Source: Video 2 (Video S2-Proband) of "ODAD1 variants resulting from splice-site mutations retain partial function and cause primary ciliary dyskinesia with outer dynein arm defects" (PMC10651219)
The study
The authors examine a 12-year-old girl with primary ciliary dyskinesia, an inherited disease of motile cilia, who carries two different splice-site mutations in ODAD1 (c.71-2A>C and c.598-2A>C). ODAD1 is part of the complex that docks outer dynein arms, the motors on ciliary microtubules. They study her cilia and the mutant proteins.

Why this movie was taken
It is part of the high-speed video microscopy of ciliary activity, compared with people without the disease. Living respiratory epithelial cells were brushed from a segmental bronchus, suspended in medium prewarmed to 37°C and filmed on an inverted microscope at 120 frames per second. No fluorescent marker is described for this imaging. One panel; no scale bar or clock. The playback speed of this file is not stated.

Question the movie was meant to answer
What movement, if any, do the cilia on this patient's cells show?

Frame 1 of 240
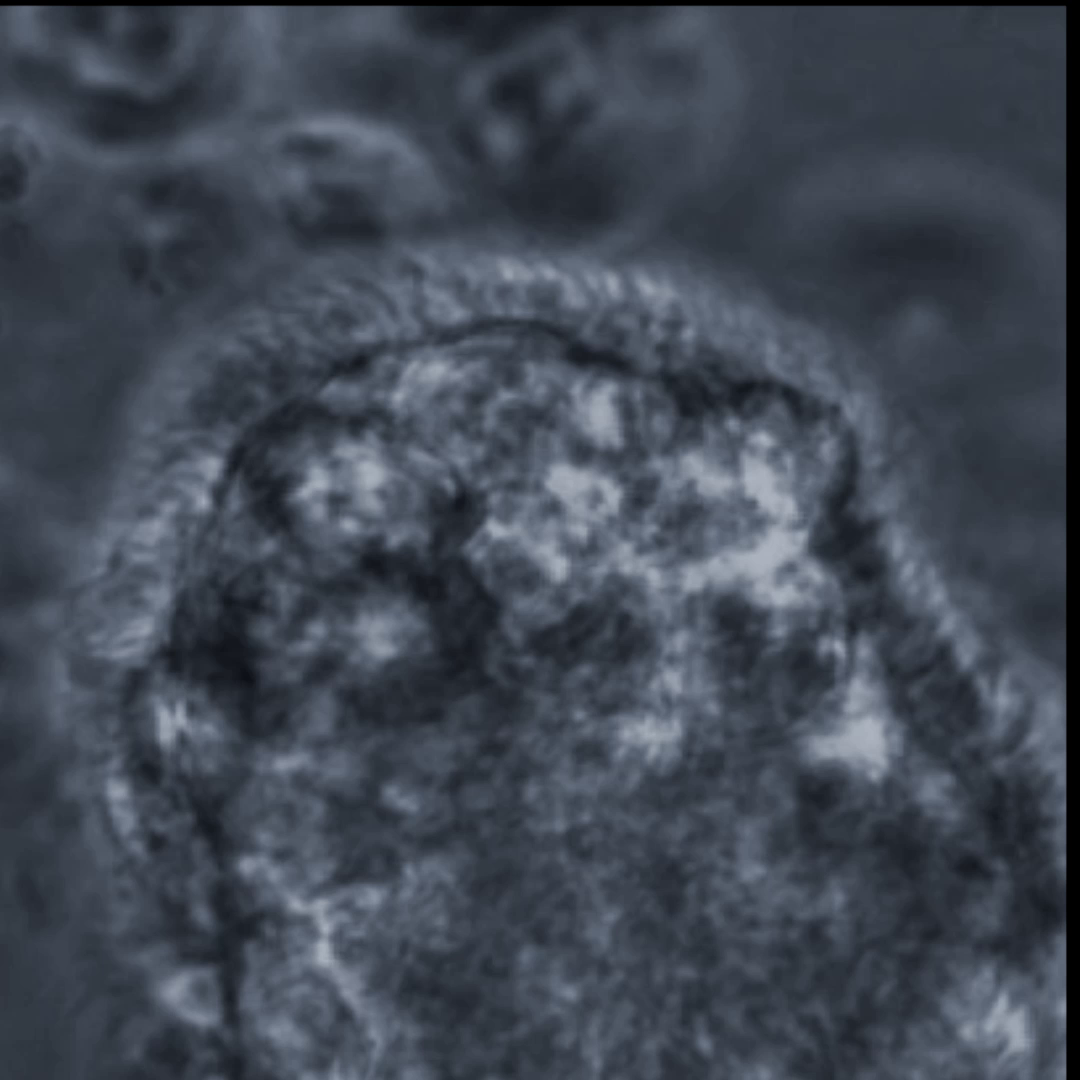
A cluster of living bronchial epithelial cells has come away in the brush, with its apical surface curving outward into the medium. Multiciliated cells cover most of that surface: a dense fringe of cilia stands beyond the dark apical border, where basal bodies would anchor them. Out-of-focus rounded bodies nearby are probably loose cells.

In healthy airway, each cilium bends because dynein motors slide its microtubule doublets past one another. Outer arms supply most of the power and beat frequency, while inner arms mainly shape the bend. Neighbouring cilia beat slightly out of phase, forming waves that move mucus, typically around ten or more beats per second near body temperature. ODAD1 helps dock the outer arms, so its loss should leave cilia built but underpowered. The movie tests whether this patient's cilia still beat, merely twitch or stand still.

The cells have clearly built cilia: the fringe is fairly even in depth, and fine, roughly parallel shafts lean together over parts of the crown and one flank. That shows assembly and a similar posture at this moment, not that the basal bodies point the same way. This single frame cannot reveal motility, since a short exposure could also freeze a beating cilium, and light microscopy cannot resolve whether dynein arms are missing.

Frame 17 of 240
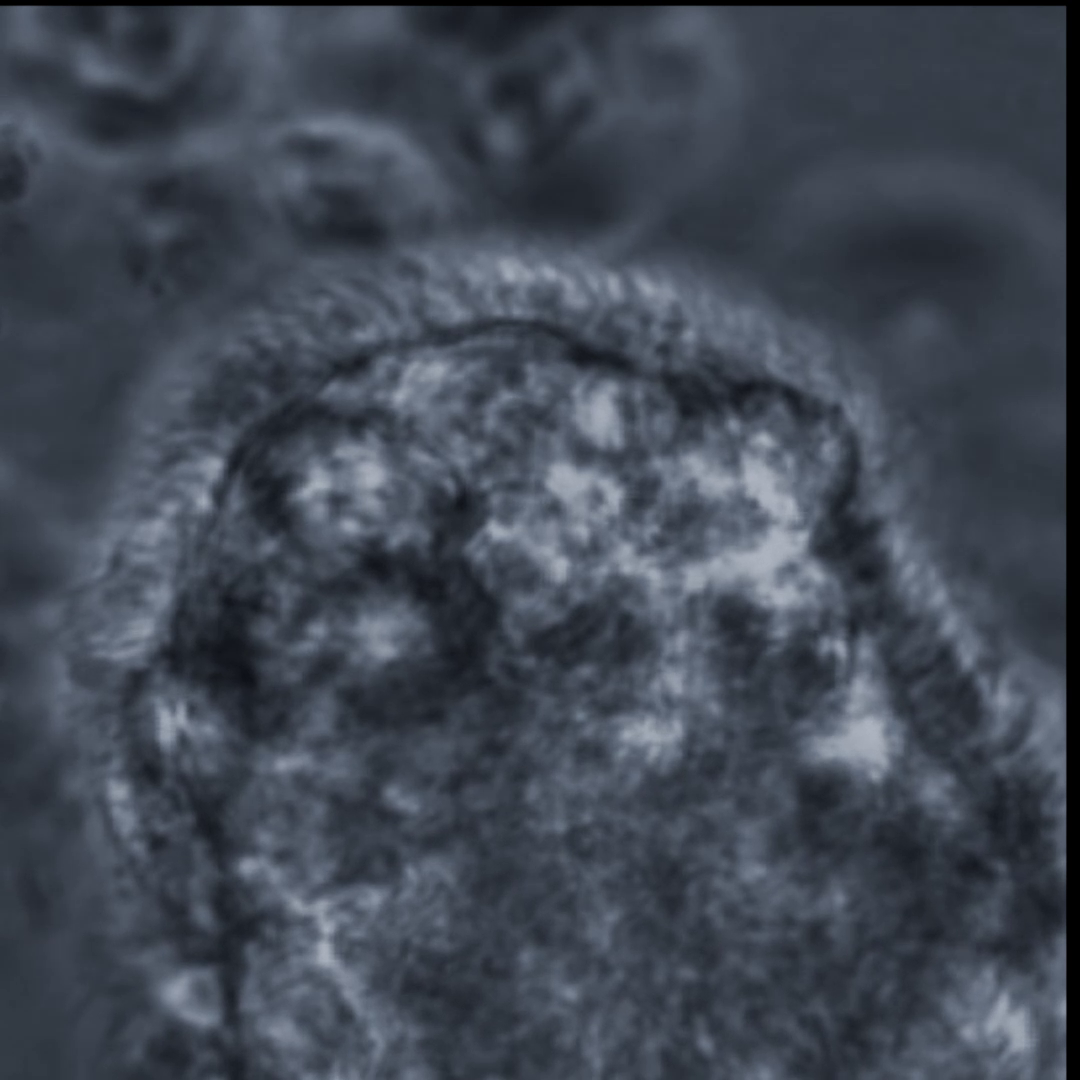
The cilia are holding their posture rather than beating. The leaning shafts over the crown and along the flank keep the same angle and spacing throughout, and no bend or wave travels along the fringe. If the file retains every frame recorded at 120 per second, this covers about 0.13 s, enough for at least one healthy beat at ten per second. A normal stroke should therefore have swept these shafts through clearly different positions.

This fits a failure of force generation in assembled cilia: without ODAD1-dependent docking, outer dynein arms probably cannot attach to the doublets, and the remaining inner arms do not produce a visible bend. In other ODAD1-deficient airways, cilia are mostly immotile, with some twitching. Brushing damage or ATP loss could also stop cilia, and very small twitches or an occasional beat after a pause could still be missed, so this short interval supports, but does not prove, a lasting dynein defect.

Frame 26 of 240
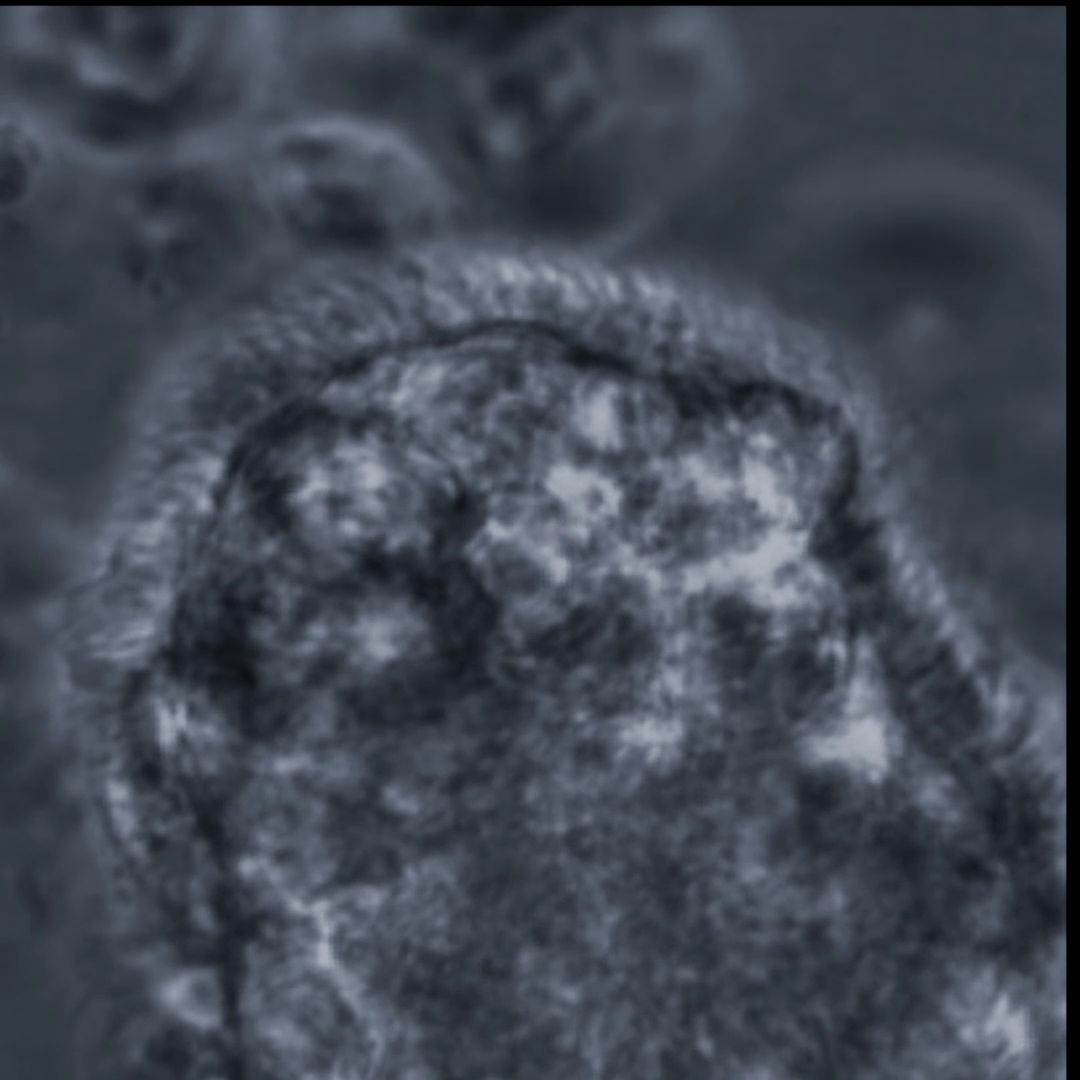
The cilia remain still, with no visible stroke, twitch or travelling wave. The slanted shafts over the crown keep their lean and spacing, and so does the flank. If every recorded frame was kept, this interval adds about 0.075 s, bringing the total to roughly 0.2 s, or about two beats at ten per second. These closely spaced views also make it unlikely that beating cilia were merely caught at the same phase each time, since a normal stroke would show intermediate positions.

The nearby loose cells hold their places too, so there is no sign of strong ciliary flow pushing them, although this is weak evidence because they may be stuck or too far away. The axonemes are probably resting in a passive shape, with too little coordinated dynein force to start a bend. The stillness alone still cannot separate missing outer arms from cells that have run down after brushing.

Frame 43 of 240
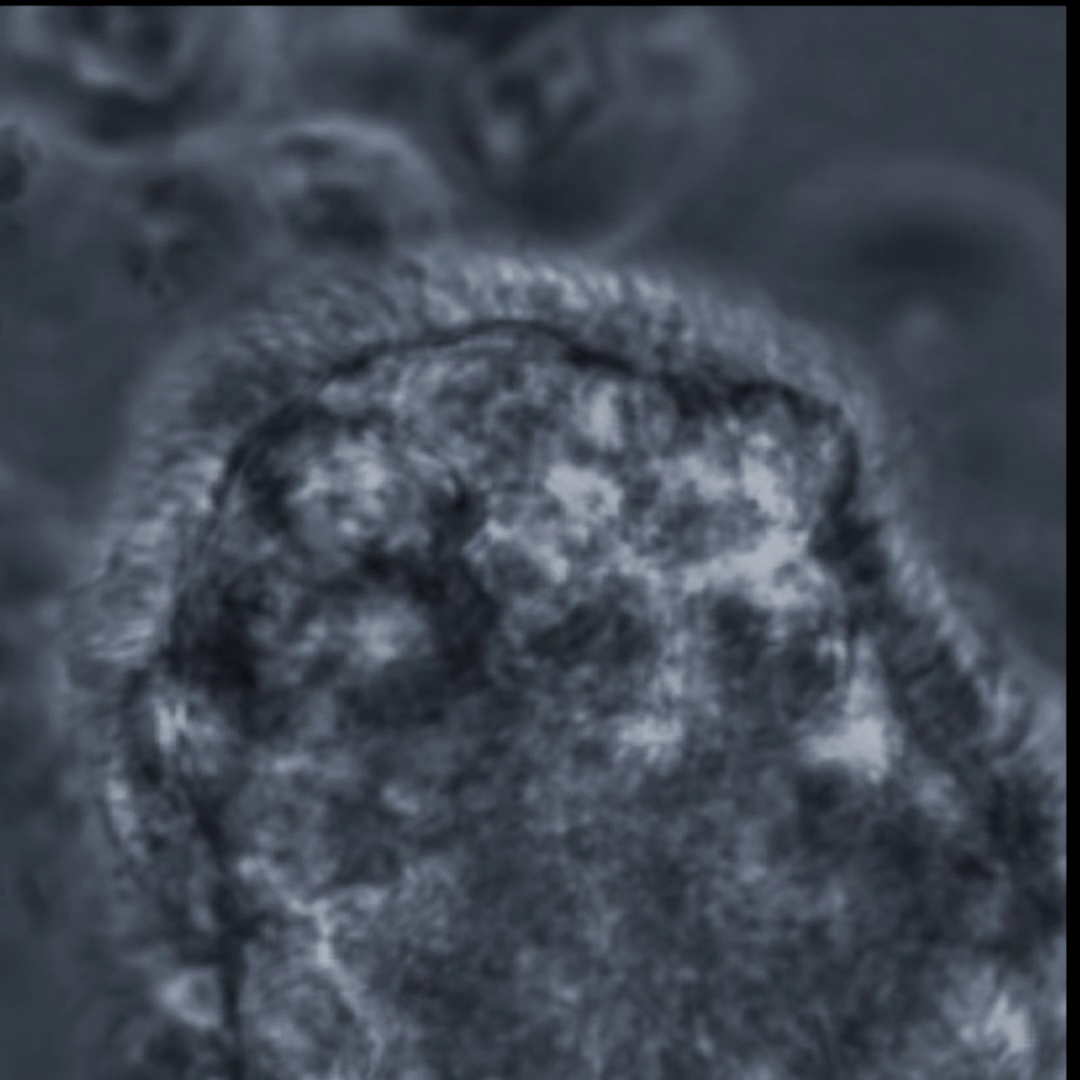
The cilia still do not beat. The shafts over the crown keep the same lean and spacing against the apical border, and the fringe on both flanks shows no stroke, twitch or passing wave. If every recorded frame was kept, this adds about 0.14 s, bringing the total to roughly 0.35 s, or three to four beats at ten per second.

The stillness spans the whole visible ciliated edge, which probably belongs to several cells, so a pause in one cell is a poor explanation. A shared cause fits better: either the inherited loss of outer-arm docking, or damage or ATP loss affecting the whole cluster. The out-of-focus loose cells change slightly in outline, but this is probably slow drift or a small focus change; they are not swept along as strong ciliary flow would do. A rare twitch could still appear later.

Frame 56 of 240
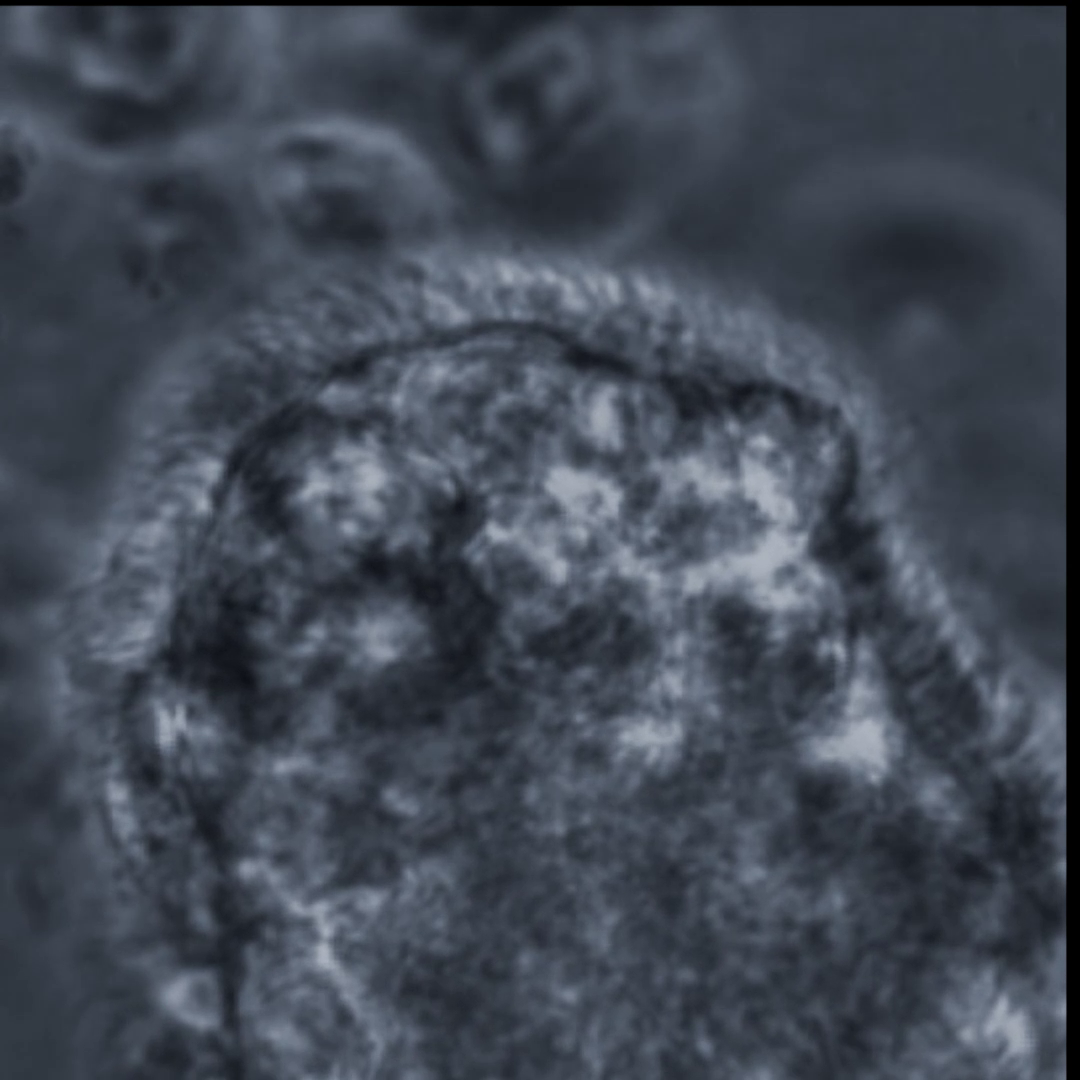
The cilia stay immobile: shafts over the crown and along both flanks keep the same lean and spacing, with no stroke, twitch or wave. If every recorded frame was kept, this adds about 0.11 s, for a total near 0.46 s. That begins to count against a slowed beat as well as a normal one, since cilia working at only three or four beats per second should have completed at least one cycle by now.

The cluster does not rock either, and its apical border holds its line. Detached, freely floating epithelium is often shaken by its own beating cilia, so this agrees with little force reaching the medium, though the piece may be stuck down. The remaining inner arms, if present and active, are producing no bend visible at this resolution. The choice between absent outer arms and cells that have run down remains open.

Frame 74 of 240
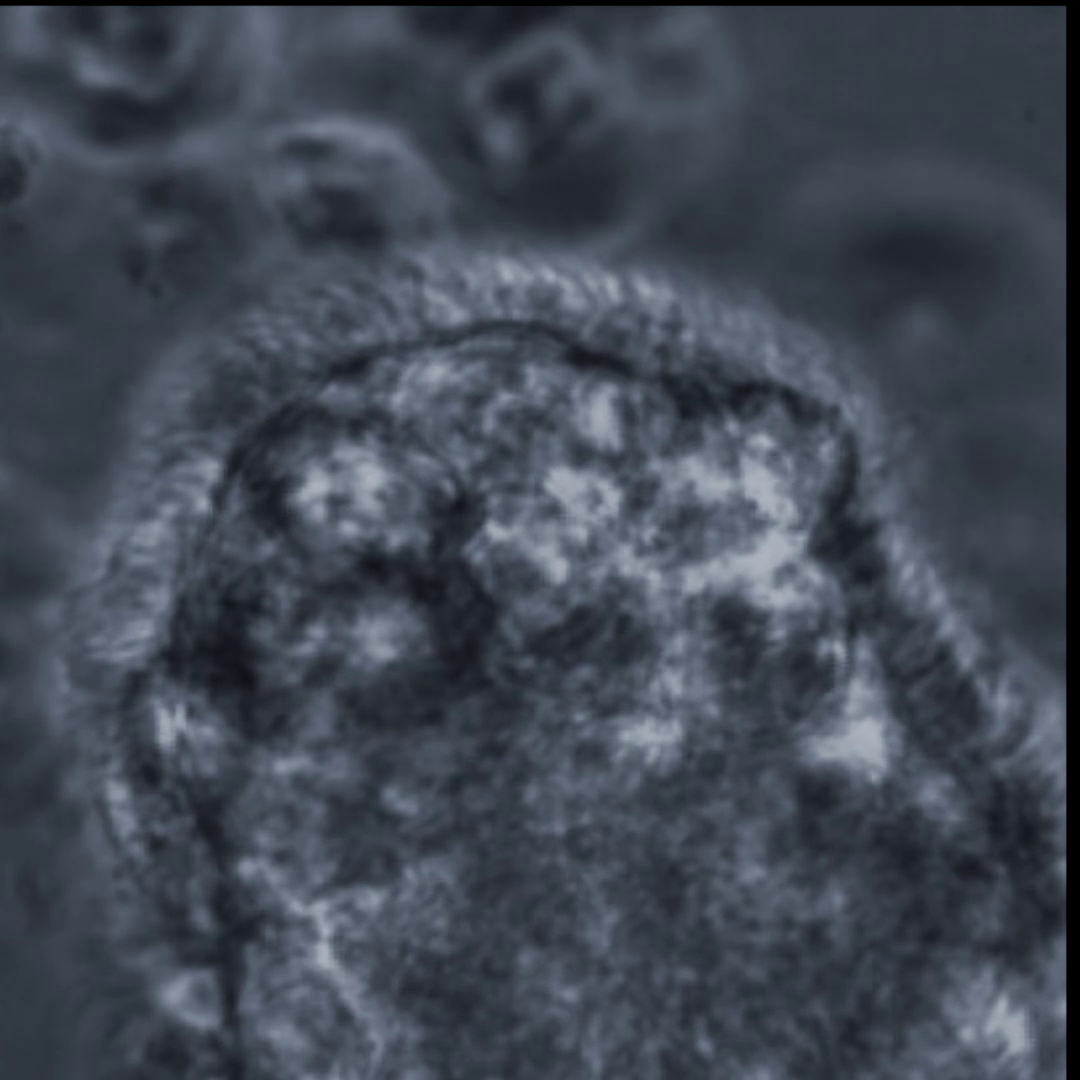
The cilia remain immotile: shafts over the crown keep the same lean and spacing above a steady apical border, and both flanks stay still. What changes lies outside the fringe, where a loose cell above the crown comes into sharper focus, so it is free to shift or tilt while the cilia beside it are not moving. If every recorded frame was kept, this adds 0.15 s, for a total near 0.6 s, about six beats at ten per second. Even cilia slowed to two beats per second should have completed a cycle by now, so strongly slowed beating is becoming unlikely, though rare twitches are not excluded.

This matters because mucus transport needs repeated, asymmetric strokes: a well-populated fringe that does not bend cannot propel the layer above it. If these cells represent the patient's airway, clearance there would probably depend largely on cough. The movie shows only the missing motion; whether outer arms are absent from these axonemes still needs electron microscopy or staining for dynein.

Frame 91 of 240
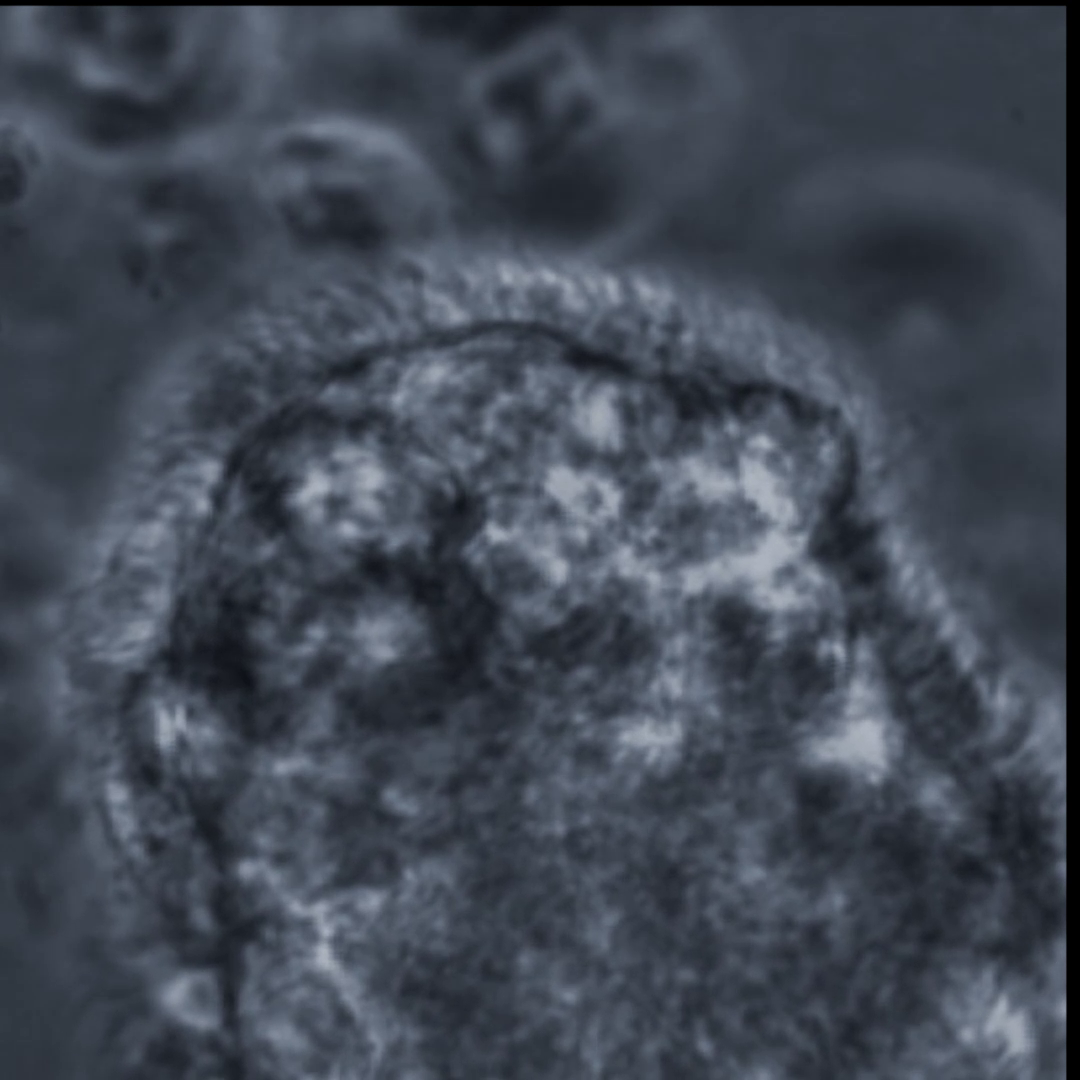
The cilia stay immotile. Their shafts keep the same lean and spacing over the crown and on both flanks, and the apical border beneath them does not shift. If every recorded frame was kept, this adds about 0.14 s, for a total near 0.75 s, or seven to eight beats at ten per second.

A small particle in the open medium, well away from the fringe, shifts slightly, probably by Brownian motion or slow drift. The fluid is therefore not frozen, and the still fringe is not just a repeated image.

The shafts stand straight and ordered rather than collapsing, which suggests that their microtubule framework is still stiff. That fits missing outer-arm force in an otherwise built axoneme, but ATP-starved cilia can also lock stiffly in rigor, so posture cannot decide between them. Regrowing cilia from the patient's cells in culture would help separate inherited immotility from brushing damage.

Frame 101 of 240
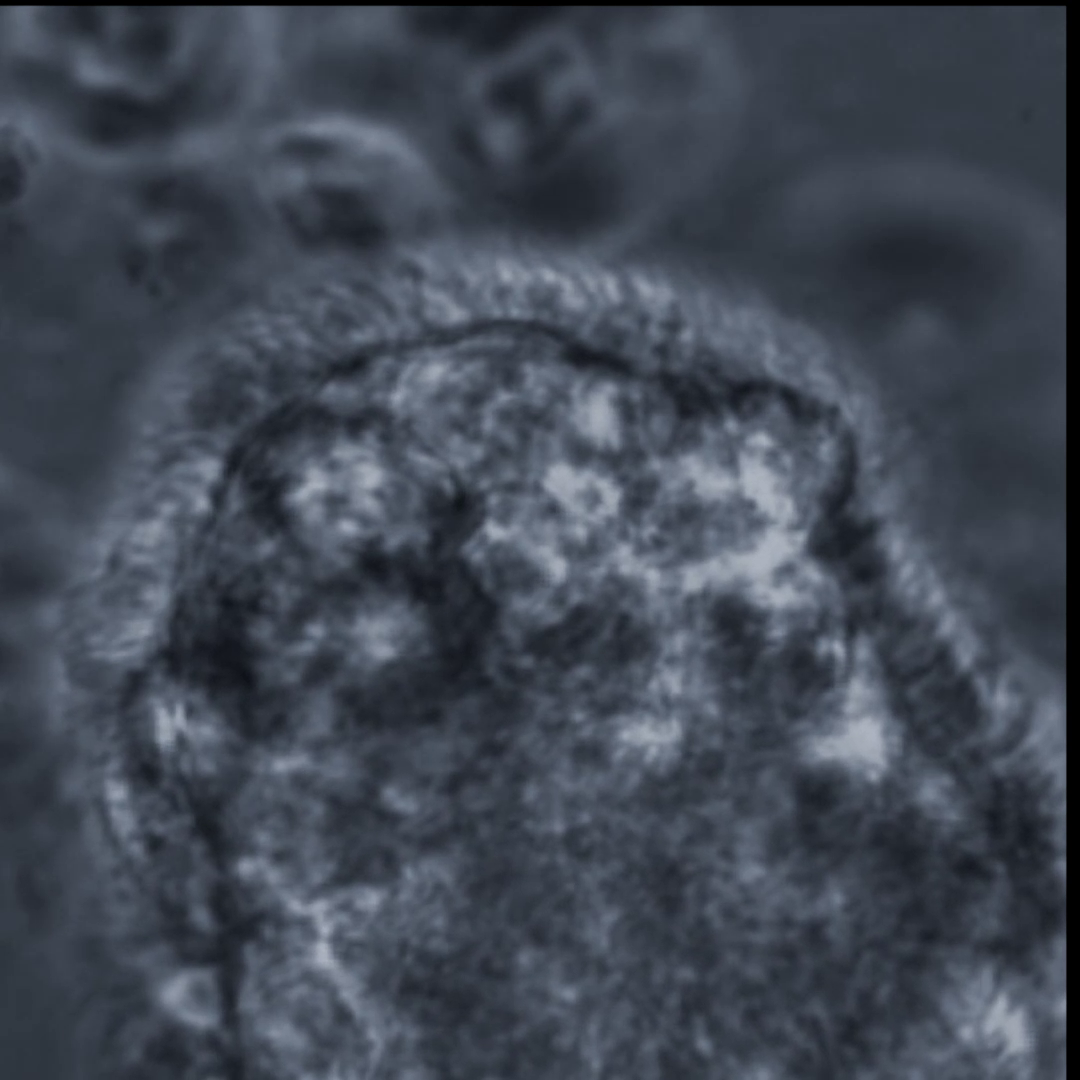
The cilia remain immotile, with the same lean and spacing over the crown and no stroke or wave along either flank. If every recorded frame was kept, this adds about 0.08 s, for a total near 0.83 s, or roughly eight beats at ten per second. The small particle in the open medium has again shifted slightly, while the fringe has not. That motion is too small and too far from the cilia to imply ciliary flow.

Inside the cells, the granular cytoplasm beneath the apical border keeps its arrangement, though its light-and-dark tone changes gently by more than flicker. The change belongs to broad, ring-like shading that crosses cells and fringe alike, probably thrown by something out of focus, so it is not organelle traffic or a ciliary stroke. Fixed granules say little about whether the cells are healthy: organelle transport by motors typically covers only a fraction of a micrometre in so short a time, so even active cells could look still. Inherited loss of outer-arm force and run-down after brushing therefore remain unseparated.

